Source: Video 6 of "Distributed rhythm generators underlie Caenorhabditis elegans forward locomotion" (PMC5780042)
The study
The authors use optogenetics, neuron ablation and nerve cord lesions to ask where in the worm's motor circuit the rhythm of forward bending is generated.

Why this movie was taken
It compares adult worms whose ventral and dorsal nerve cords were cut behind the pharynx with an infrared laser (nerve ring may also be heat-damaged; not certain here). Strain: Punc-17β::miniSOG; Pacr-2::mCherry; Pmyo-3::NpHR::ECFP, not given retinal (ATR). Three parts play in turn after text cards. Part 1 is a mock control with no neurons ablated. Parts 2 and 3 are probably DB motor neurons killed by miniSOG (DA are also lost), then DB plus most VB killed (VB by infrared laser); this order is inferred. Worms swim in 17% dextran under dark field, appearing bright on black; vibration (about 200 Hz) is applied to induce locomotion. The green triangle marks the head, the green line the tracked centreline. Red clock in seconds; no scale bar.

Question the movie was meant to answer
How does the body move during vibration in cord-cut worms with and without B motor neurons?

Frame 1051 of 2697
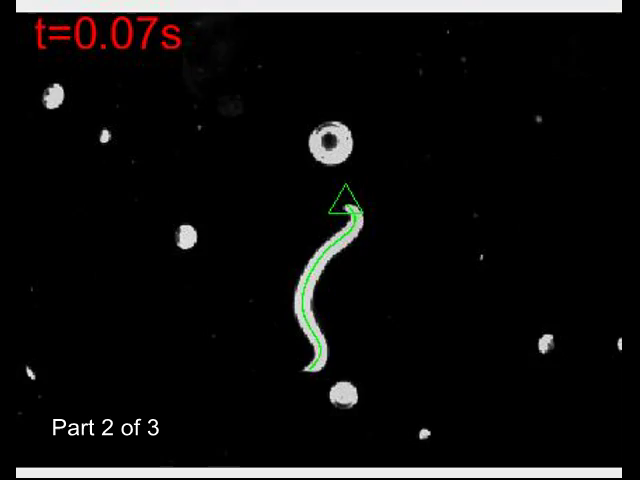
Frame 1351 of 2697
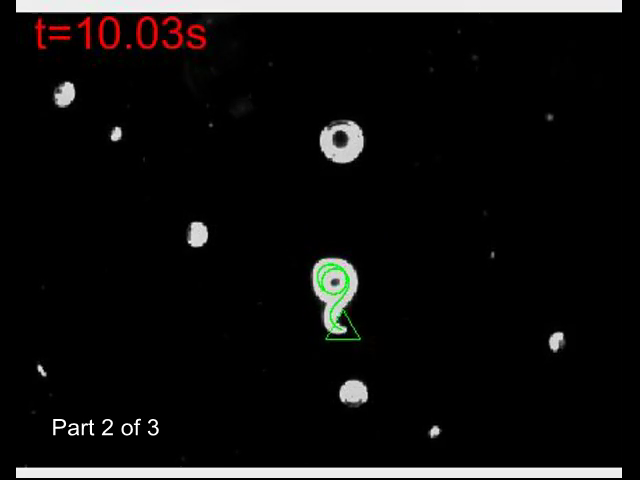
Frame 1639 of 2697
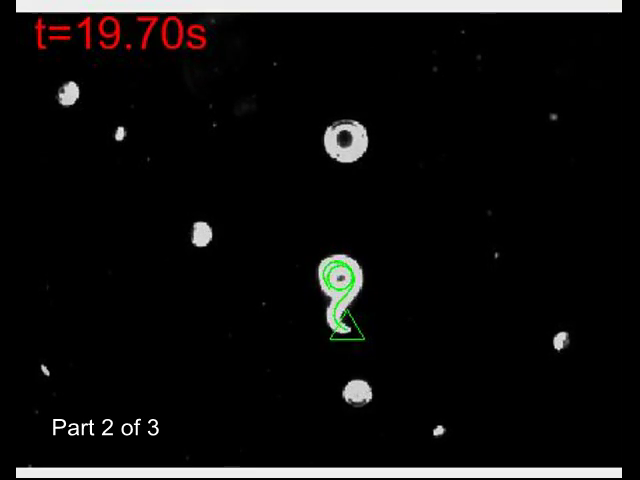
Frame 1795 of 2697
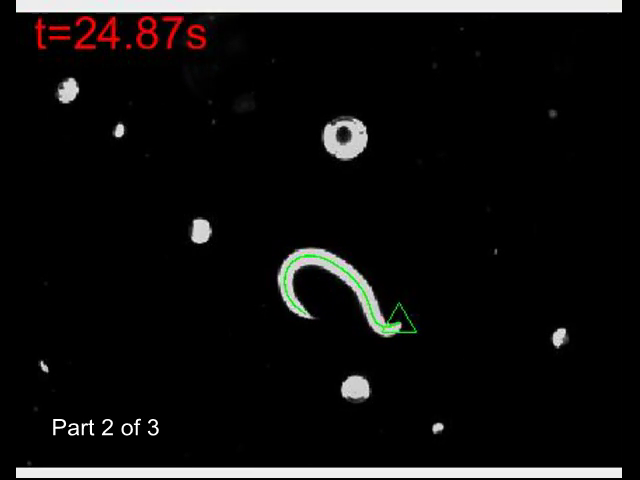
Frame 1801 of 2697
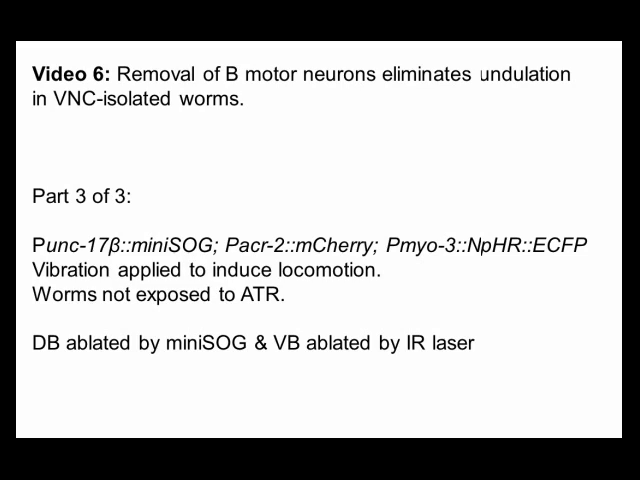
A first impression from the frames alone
Fast switch into a one-sided coil that then holds for about 19 s. Seen: the trunk barely changes until about 0.9 s, closes into a loop by 1.4-1.7 s, then stays coiled with almost no visible twitch until about 20.5 s. The control coils at nearly the same clock time but reopens within about half a second. Known: DB cells excite dorsal muscle and, through VD neurons, relax ventral muscle. Inference: the DB-ablated trunk can still enter a bent state but cannot leave it, so DB may supply the release step of a cycle. Tonic VB drive, with stretch feedback sustaining the bend, could latch it. Mechanical holding by overlapping turns, muscle tone, DA loss or heat damage could also explain it.

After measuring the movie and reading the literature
Worm without dorsal motor neurons coils when shaken
One worm lacking its dorsal motor neurons curled up within about half a second and stayed curled for about 19 seconds before slowly opening; the source paper already plots this coil and calls it a response to shaking.

The test that would settle the mechanism cannot be run here: nothing shows muscle or VB activity, and the movie does not mark when vibration is on. What follows is one worm per condition.

The DB-ablated worm in part 2, with cut nerve cords and DA also lost, does snap into a coil and hold it. Its outline width falls from 181 px at 0.90 s to 86 px at 1.40 s, when the loop closes, stays at 78-96 px until 20.57 s, and reaches 141 px by 24.9 s. The hold is not frozen: the central hole shrinks for many seconds and the tail tip winds until about 9 s. The mock worm loops repeatedly until about 2.8 s and then swims. The DB+VB worm folds only at 16-18 s and stays folded to the end.

I first thought bubble motion marked the shaking, and so the coil ended with the stimulus. A repeat weakened this. In part 2 the field lurches at coil onset and comes to rest near 21.2 s, but it was no stiller before onset than during the hold, and it jumps as far at 7.4 s while the worm does nothing. The match is seen in 1 of 3 parts and cannot be checked in the other two. The DB+VB worm does not open, and the paper's map shows the mock worm active to about 25 s. That the hold needs continued shaking is therefore unproven.

The coil itself has an ordinary likely cause. DB and DA excite dorsal muscle and drive the VD cells that relax ventral muscle; killing VD gives a ventral bias. Without them, general excitation should bend the trunk ventrally. Side is inferred, since the colour code is arbitrary unless stated. A VB latch and mechanical holding are less likely but not excluded. DA loss cannot be separated in this strain, though cord-cut worms without A neurons still undulate.

The source paper already has the finding. Fig 6-supp 2C plots it, the legend says DB-ablated worms nearly always coiled in response to the stimulus, with 1 of 8 trials oscillating against 28 of 32 in mock, and the text cites Video 6. Fig 5A reports coiled tails after DB removal with uncut cords, and disrupted DB in vab-7 gives a steadily one-signed tail. Neither of 2 other movies repeats the condition, and neither shows a long coil.

So the observation stands, its cause is untested, and little is new beyond the time course in one worm.

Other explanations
1. Self-sustaining VB/stretch latch (first reader): about 15%. For: fast entry and long hold. Against: the hole keeps shrinking for many seconds, so it is not a fixed state, and it opens without any visible reversal of drive. Not excluded, because vibration off-time is unproven.
2. Mechanical holding by overlapping turns: about 8% as main cause. Against: it tightens, then opens smoothly; the mock worm escapes overlapping loops in under a second. May contribute.
3. DA loss rather than DB loss: not separable, since this line loses both. A-ablated, cord-cut worms still undulate (Fig 6-supp 1), against DA loss alone.
4. Heat damage or general rigidity: about 5%. Mock worms with the same cut are scored oscillating in 28 of 32 trials.
5. Muscle fatigue or fading drive ending the coil while shaking continues: possible, about 5%; untested.
6. Splice or display artefact: under 2%.

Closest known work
Nearest: PMC5780042 (opened; source), the same coil, strain and plot. Left as new: only the measured course of tightening and opening in one worm.
PMC3614513 (opened): DA/DB drive VD, and VD ablation gives a ventral bias; no DB ablation or cord cut.
PMC8560089 (opened): relaxation-oscillator model with bend thresholds switching the active side; head bending, no DB loss.
PMC6173582 (opened): AS cells excite dorsal muscle and VD; activating all cholinergic cells causes coiling.
PMC5780044 (opened): B cells ablated as a class; no DB-only coil in the passages read.
Wen 2012: the guessed id was not in the open collection; known only through the source text.

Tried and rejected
Rejected: my earlier claim that bubble motion shows the shaking stopping as the coil opens. Evidence against, from a repeat with bubbles located properly: in part 2 the field was not still before onset (0.23 px per step, against 0.26 at 10-19 s); an equally large jump (about 11 px) at 7.4 s went with no change in the worm; opening at 20.7 s precedes full rest at about 21.2 s. In the mock, the bubble steps are only 0.23 px at 1 s and long smooth moves later (probably stage recentring) hide any off-time. In DB+VB the faint bubble was matched unreliably. So the timing match appears in 1 of 3 parts and cannot be checked in the other two.

Also rejected: a first bubble box that included the worm; failed templates; the Video 5 run; centreline curvature inside the coil.

